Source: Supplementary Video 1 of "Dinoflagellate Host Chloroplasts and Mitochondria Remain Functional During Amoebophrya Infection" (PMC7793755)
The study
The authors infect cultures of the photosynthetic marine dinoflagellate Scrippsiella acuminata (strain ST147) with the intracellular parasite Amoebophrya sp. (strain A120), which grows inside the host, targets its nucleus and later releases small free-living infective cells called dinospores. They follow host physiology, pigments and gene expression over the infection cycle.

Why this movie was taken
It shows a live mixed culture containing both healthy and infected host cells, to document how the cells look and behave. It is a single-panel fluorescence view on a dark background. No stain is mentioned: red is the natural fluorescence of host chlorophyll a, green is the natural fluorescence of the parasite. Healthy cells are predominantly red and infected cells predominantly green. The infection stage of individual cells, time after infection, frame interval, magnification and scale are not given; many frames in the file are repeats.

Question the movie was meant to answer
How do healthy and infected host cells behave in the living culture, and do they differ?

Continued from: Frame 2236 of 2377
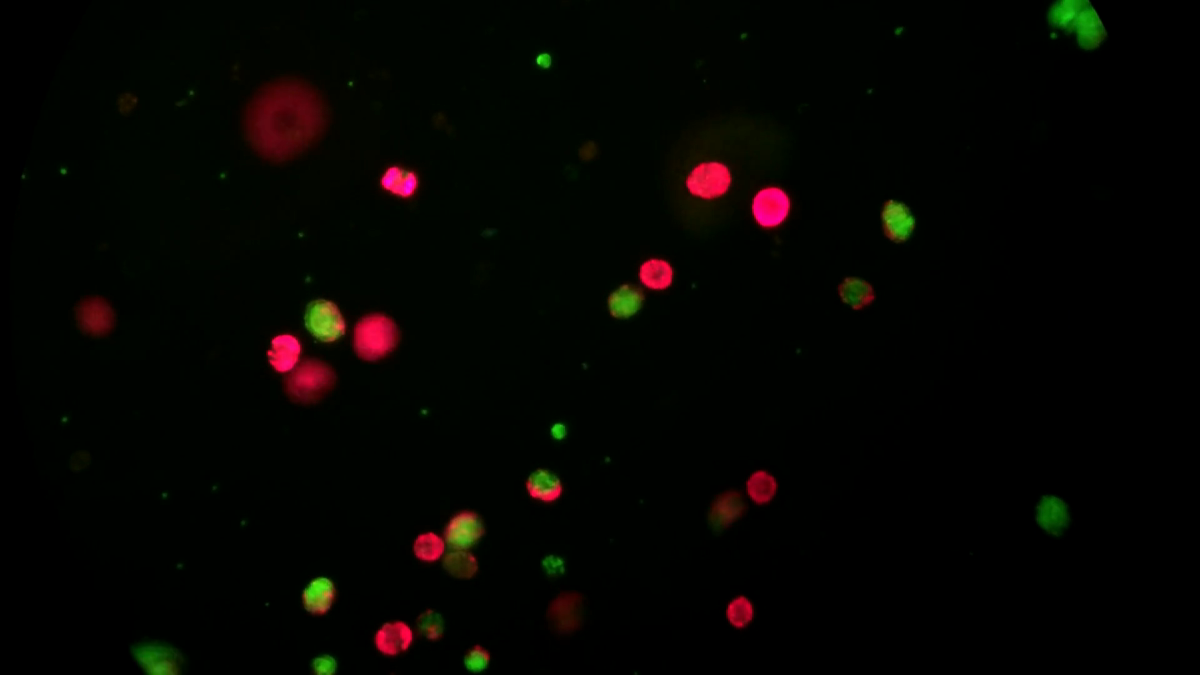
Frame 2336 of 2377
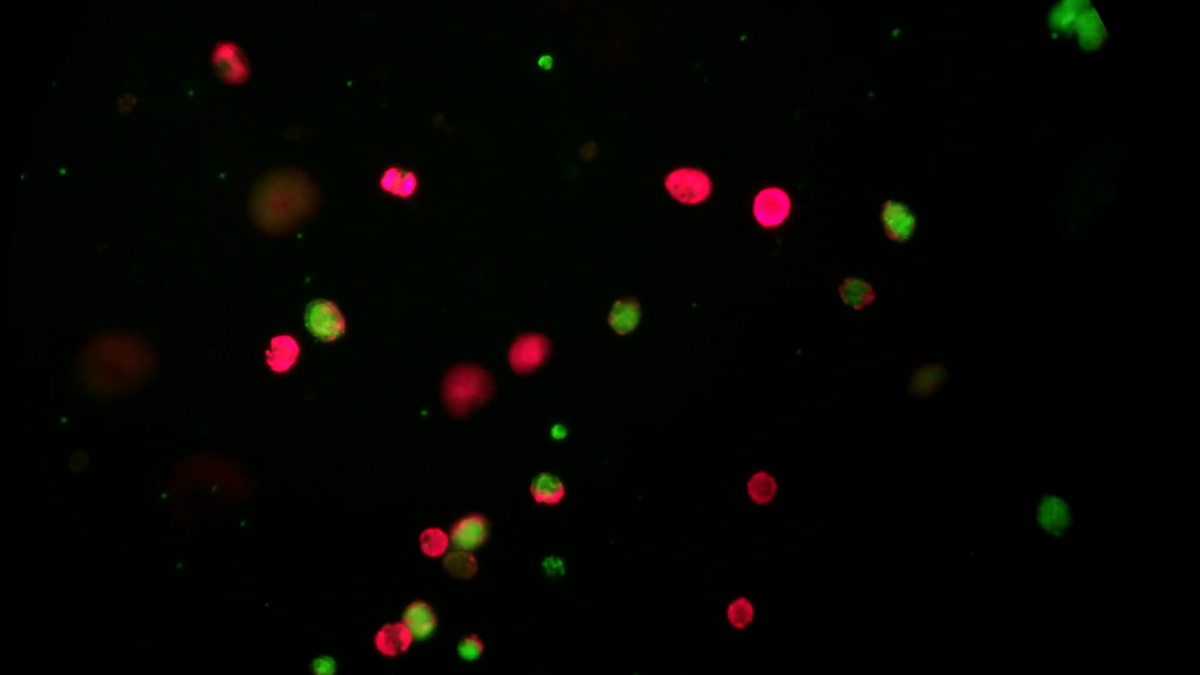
The fastest swimmer of this interval is chlorophyll-rich, but infected hosts still start runs and hold a course. A deep cell near the lower group climbs about sixteen body lengths on a nearly straight path to the upper left, roughly three per sampled moment. Another descends about ten and leaves past the lower edge, so bulk flow cannot explain both. Once in focus, the climber shows a dim, faintly parasite-like patch on one side, so my counting of blurred chlorophyll-rich swimmers as healthy was too confident; early infection is possible.

A mixed-signal host passes a stationary healthy cell and covers about six body lengths, more slowly. The infected host that had earlier moved off from the lower group first turns in place, then runs about three body lengths to a healthy cell and stops against it. Its flagella probably still respond when it resumes swimming. The left-side infected host is no longer identifiable.

The healthy host beside the central parasite-dominated cell slides around it and leaves, with no visible parasite transfer.

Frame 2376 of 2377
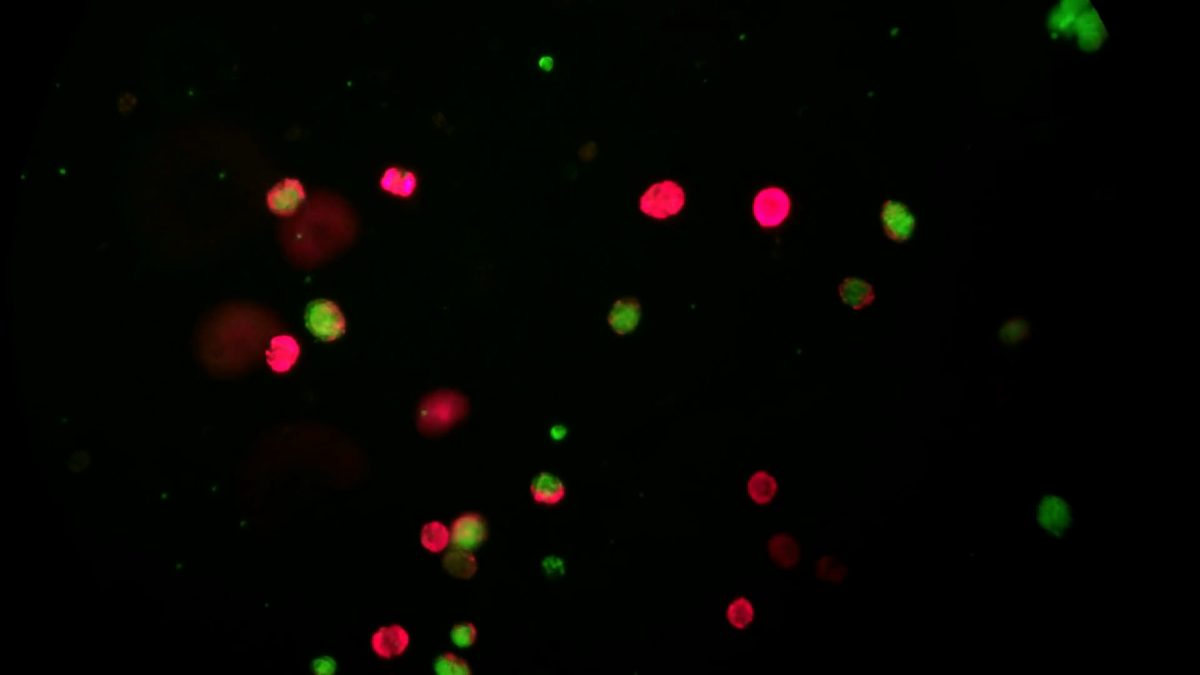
Healthy-looking and infected hosts end the movie as they began, both swimming, turning and resting. A deep chlorophyll-rich host makes the longest move, about five body lengths up and away from focus, while its neighbour descends two or three. Such divergence again favours flagella over flow. A mixed-signal host on the right covers nearly as much ground as that neighbour, about half the leader's distance.

Another infected host barely moves sideways but sharpens, revealing parasite signal among chlorophyll patches. It is probably swimming through depth, a motion that tracking across the field underestimates. The infected host near the lower group leaves the healthy cell it had met and reaches the lower edge, another brief contact with no visible parasite transfer.

The parasite-fluorescent point now inside the descending host's outline was already there, so this is overlap, not entry.

Overall, infection shown by parasite signal does not abolish swimming here. The very fastest runs come more often from chlorophyll-rich hosts, mostly deep, blurred ones in which weak parasite signal could be missed, so modest or stage-dependent slowing remains possible.

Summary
Scrippsiella swims with two flagella and photosynthesises with plastids near its surface; Amoebophrya grows inside it as a trophont. Here chlorophyll autofluorescence shows pigment the host still holds, and parasite autofluorescence shows occupancy. The interval is not given, so times are frame numbers. At frame 311 the culture already mixed chlorophyll-rich, mixed-signal and parasite-dominated hosts. From 331 to 431 both groups moved in divergent directions, arguing for flagella rather than flow. A field shift of about two body lengths around 590–609 had to be subtracted. Later, infected hosts made long runs: a sprint along the left edge and a U-shaped arc by 971, about seven body lengths by a parasite-dominated cell by 1026, about fifteen by a patchy host by 1386. A chlorophyll-rich host covered about sixteen by 2336. Individual cells alternated between running, turning and resting. Tiny parasite-fluorescent points, probably free dinospores, swam among them (681–705, 1253–1285, 1985–2005, 2057–2105), one faster than any host. Most host contacts were brief, with no visible parasite entry or release. Apparent swelling and enclosure of parasite signal proved to be cells overlapping at different depths.

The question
Largely answered. Infected hosts plainly stay motile: they swim, steer, rotate, pause and restart as healthy-looking hosts do. Speeds overlap widely, reaching about 14 body lengths per 100 frames in infected hosts and 17 in chlorophyll-rich ones. Across all moving tracks, chlorophyll-rich hosts were somewhat faster (median about 7 against 5.6) and made most of the fastest runs. Among cells sharp enough to classify well, the difference nearly vanished (6.6 against 6.2), so the lead comes from deep, blurred swimmers in which early infection may hide. Tracks are not independent cells, and motion through depth went unmeasured, so modest slowing is possible but unproven. The clearest visible difference is content: parasite signal with patchy, one-sided or rim-like chlorophyll, against chlorophyll-filled cells (frames 311, 1156, 2156). Behaviour stage by stage remains unanswered.

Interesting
First, swimming infected hosts keep chlorophyll at their periphery around the parasite signal (1386, 2156). Electron microscopy of this host and strain found plastids structurally intact, falling only from about 17 to 14% of cell volume, in hosts that keep swimming while their nucleus is degraded (PMC9478091). Sparing plastids may prolong the host's energy supply; this movie shows the pigment, not its function. Tracking infected cells with photosynthesis blocked would test whether it powers swimming.

Second, infected hosts switch between rest and fast runs: one swam to the left edge by about 1870, rested until about 1975, then ran to the lower edge by 2106. Stillness can be a reversible state rather than paralysis. I am fairly sure of the switching, though contact or response to the excitation light could contribute. Not every case recovers: the patchy host slowed after about 1700 and only crept afterward. Three-dimensional tracking of staged cells under dim or infrared light would test this.

Third, a compact parasite-fluorescent body, bright until about 1460, lost more than half its signal by 1537 and had nearly faded by 1646, while its neighbouring particle and two other compact bodies stayed bright. That makes focus or bleaching unlikely and rupture with leakage more likely; whether it was a dying parasite is a guess. Viability dyes would test it, and faster, closer imaging would show any dinospore release.

